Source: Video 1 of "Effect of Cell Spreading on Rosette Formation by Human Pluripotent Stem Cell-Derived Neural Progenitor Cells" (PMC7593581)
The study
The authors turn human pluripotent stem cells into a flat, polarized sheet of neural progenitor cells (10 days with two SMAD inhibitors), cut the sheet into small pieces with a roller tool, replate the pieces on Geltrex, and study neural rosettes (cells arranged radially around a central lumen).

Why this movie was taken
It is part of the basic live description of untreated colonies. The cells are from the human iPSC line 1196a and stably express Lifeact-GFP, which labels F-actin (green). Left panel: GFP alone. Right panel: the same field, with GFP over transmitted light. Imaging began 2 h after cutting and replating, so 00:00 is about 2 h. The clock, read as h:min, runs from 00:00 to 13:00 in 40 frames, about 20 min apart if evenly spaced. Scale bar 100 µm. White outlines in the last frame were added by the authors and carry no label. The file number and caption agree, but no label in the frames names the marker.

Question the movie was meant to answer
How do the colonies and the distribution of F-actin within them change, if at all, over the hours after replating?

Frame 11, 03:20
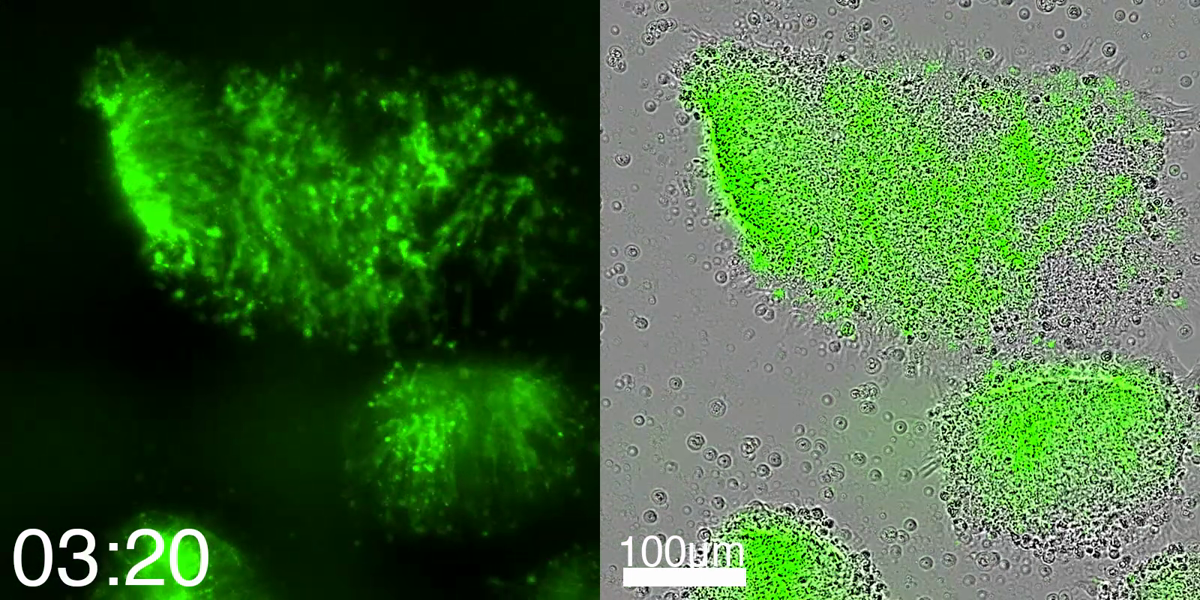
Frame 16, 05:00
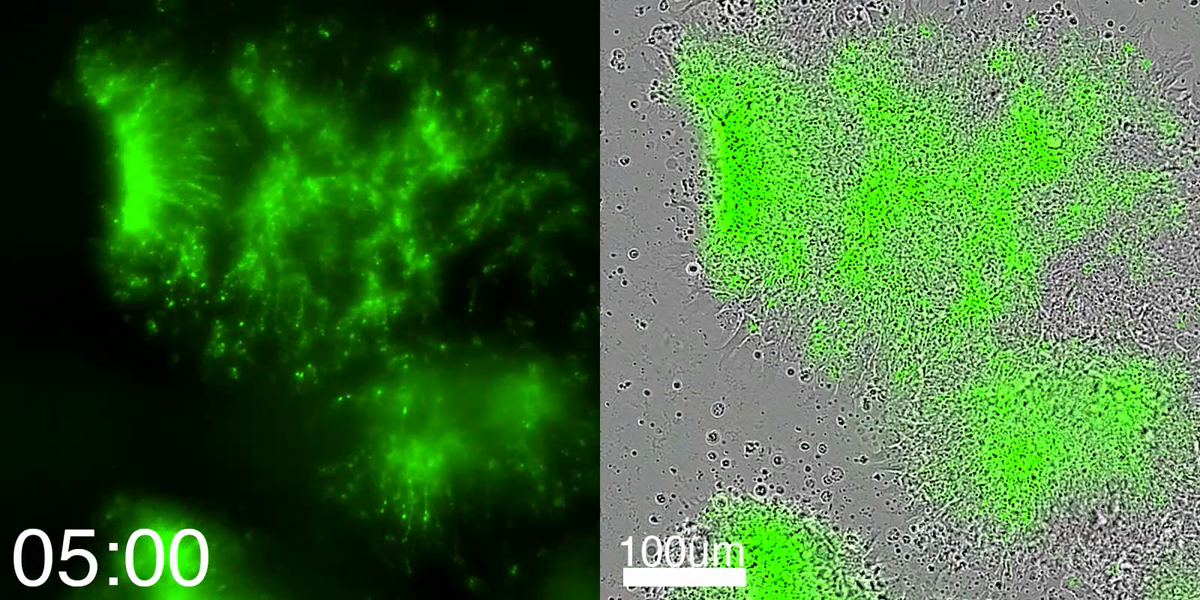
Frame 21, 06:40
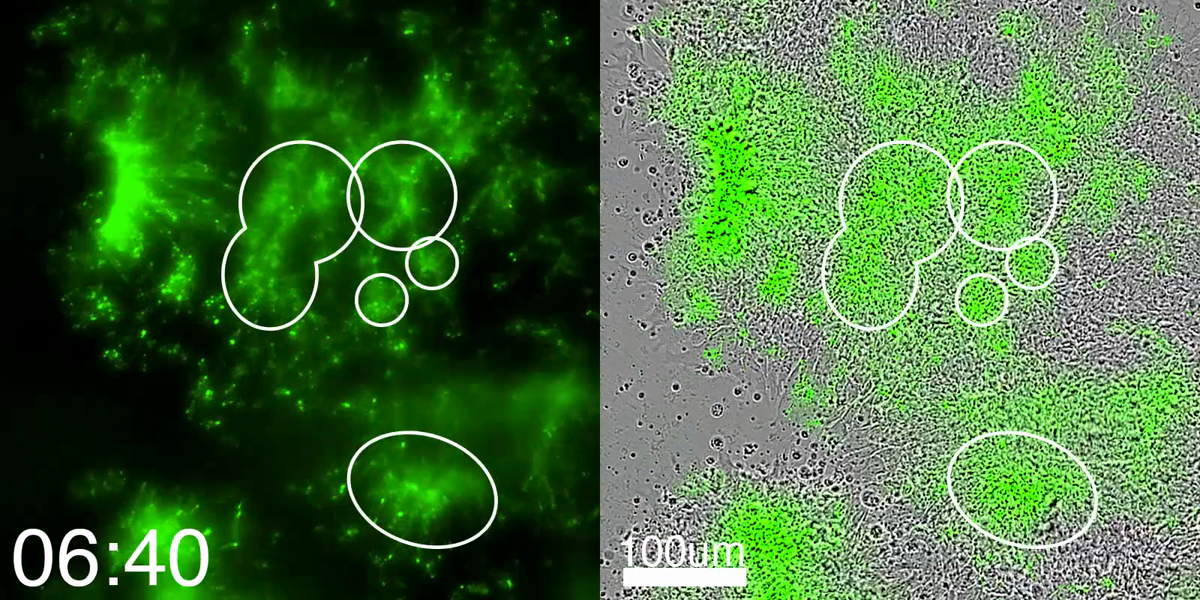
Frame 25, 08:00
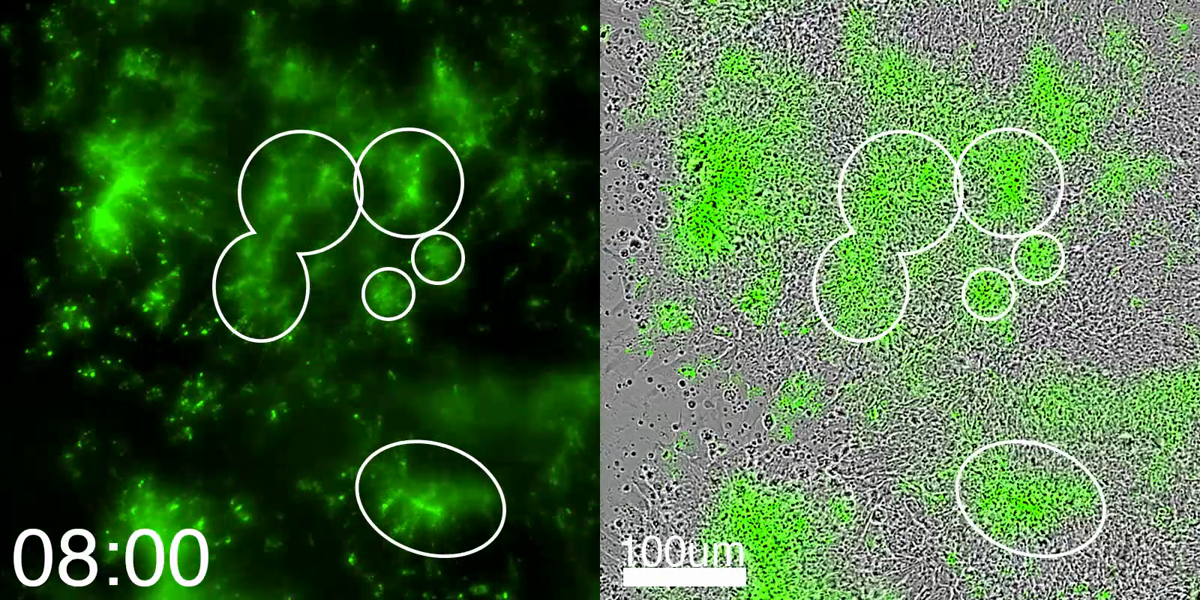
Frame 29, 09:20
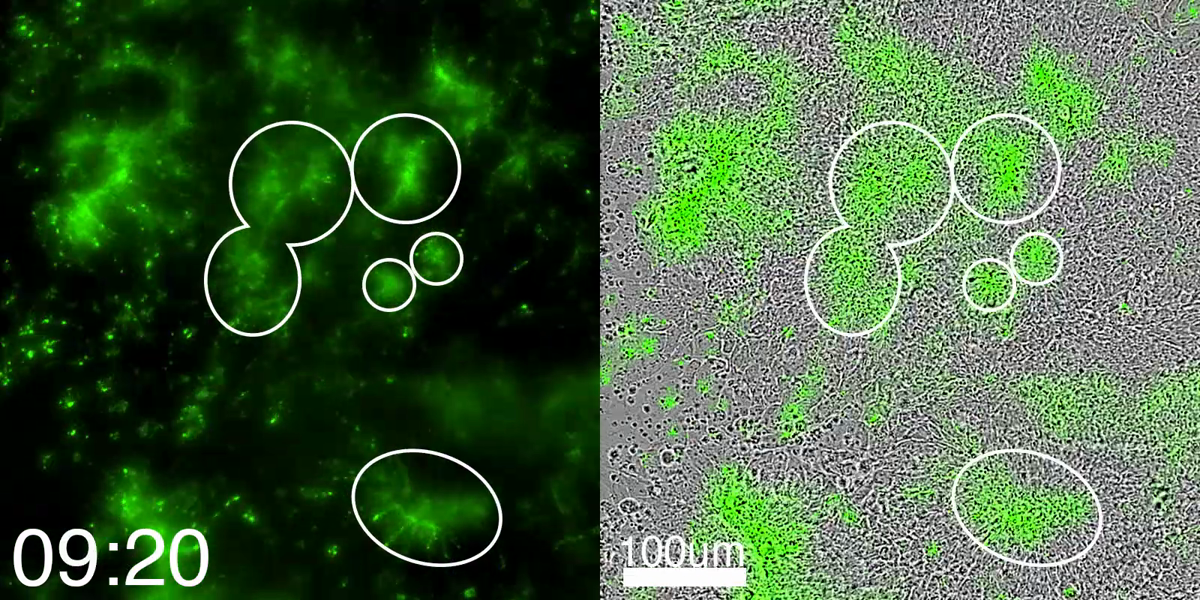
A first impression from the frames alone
The most rosette-like radial F-actin array is transient and dissolves instead of becoming an outlined region. Seen: the band shortens, then becomes a bright core with streaks spreading widely (about 07:00-08:00). This array is larger and brighter than anything inside the outlines, but it splits and disperses by 09:20, and the authors do not outline it. Meanwhile cells and scattered foci appear outside the band. Inference: a radial actin pattern alone may not predict a stable rosette. This one may be a rolled edge that unrolls as cells spread past it, whereas interior groups with neighbours on all sides persist. Distance from a free edge could therefore be a stability rule.

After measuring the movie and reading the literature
Bright edge actin band splits into ridges
In one spreading patch of human neural progenitor cells, the bright actin band at its left edge shortens, fans out and fades, but curved actin ridges remain in its place at the end of the movie, so it is remodelled rather than cleanly lost.

First, what is missing: no z-sections, no apical or basal marker in this colony, no null for the tracking, and one clear band. Fold, lumen and cause are therefore untested.

When a polarized neural progenitor sheet is cut and replated, its apical actin coat is gathered into rosette centres. Here the brightest actin lies along the left free edge of the large piece. The first reader saw this band shorten, fan out and disperse, and proposed that edge arrays are transient whereas interior groups persist.

The early part is real. The band sharpens from about 02:20 beside a bright, smooth rim. Between 06:00 and 09:20 it shortens, kinks and grows a fan of streaks, while cells and foci appear outside it.

It does fade. The whole panel dims about threefold from 06:00 to 13:00, but the left side's 95th percentile falls 58%, faster than the outlined regions (about 28-47%), and it loses the lead by 09:20. That supports part of the first reader's account.

It does not vanish. Curved ridges remain in its place at 10:00-13:00, forming one connected object until 11:00 and two at 13:00. Optical flow carries band points onto them. Backward tracking returns 98% of ridge points to a large band-and-fan box but only 18% to the thresholded core, so the ridges probably come mainly from fan and flanks. Mean brightness looks higher in the ridges than in the outlines, but that comparison is biased by selection.

The stability rule is not supported. Outlines are not a survival census: other persistent foci are unoutlined. Of four bright marginal domains in untreated colonies, two persist recognisably, one blurs to a haze and one empties or leaves the frame. The published fixed colony has apical stars near its margin as well as inside. These counts neither prove nor exclude an edge effect.

The best account, partly inferred, is a raised or curled apical edge that is opened and thinned by spreading and partly divided into ridges. Dilution by expansion, the authors' own suggestion, and global dimming explain much of the fading.

The paper prints this field, band and later ridges included, and reports spreading and fission of radial domains, but in the passages read it does not discuss the band. Peripheral folding is known in a primed micropattern system, and geometry is known to control rosette number. What is left is a small, single-case description.

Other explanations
1) First reader's reading: transient pseudo-rosette that unrolls, interior arrays privileged. For: shortening, faster fall of peak brightness than in outlines, no outline, and two of four marginal domains blurred or lost. Against: ridges remain in this band; outlines omit other persistent foci, such as the star at upper right in f32-f40; in Movie 2 interior apical signal also breaks into dots while the right marginal mass survives. Unrolling is compatible with my reading. Distance from edge as a stability rule: untested, about 0.15.
2) Display or optics (bleaching, dimming, focus). For: threefold loss of total green, focus step, saturation. Against: shape change, splitting and motion are left unexplained. As whole account about 0.1.
3) Authors' dilution by expansion (Figure 3 caption). Fits fading of fan and flanks and the faster peak loss; does not by itself make ridges. Contributing, likely; alone about 0.2.
4) Contractile actin cable at a free edge. For: linear and marginal. Against: band about 60 px, about 50 um, wide with inward streaks. About 0.1.
(Rivals overlap; these are not exclusive shares.)

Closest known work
Nearest: PMC7593581 (source, opened): same field; reports apical reorganisation, spreading and fission of radial domains. Left as new: only the description of this one marginal band becoming ridges.
PMC7927627 (opened, passages): peripheral epithelium of a micropatterned neuroepithelial colony folds toward the centre; differs in mesoendoderm priming, earlier stage and no described unfolding.
PMC6205811 (Knight 2018, opened, passages): tissue size and shape control single-rosette emergence; no live marginal actin band in passages read.
PMC4608579 (Ziv 2015, opened, passages): live imaging of established rosettes, disassembly over weeks; no edge.
PMC10247533 (abstract only): mouse axial-mesoderm rosettes expand and coalesce; different tissue.
Five searches, not exhaustive.

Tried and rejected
60%-of-maximum mask over the whole movie: after f33 it jumps to small spots. Means of left bright pixels against whole outlines as proof that the band stays brightest: rejected as biased selection, and the 95th percentile goes the other way. Constant area above a percentile as proof of persistence: partly built in. Flow tracking as lineage: supportive only, no null run, 18% in core. Movie 2 box means: saturated early (p95 = 253) and left lobe leaves frame. Movies 3-5 as replicates: too short. LPA Movie 7 as a no-spreading control: the colony visibly enlarges by 13:00.

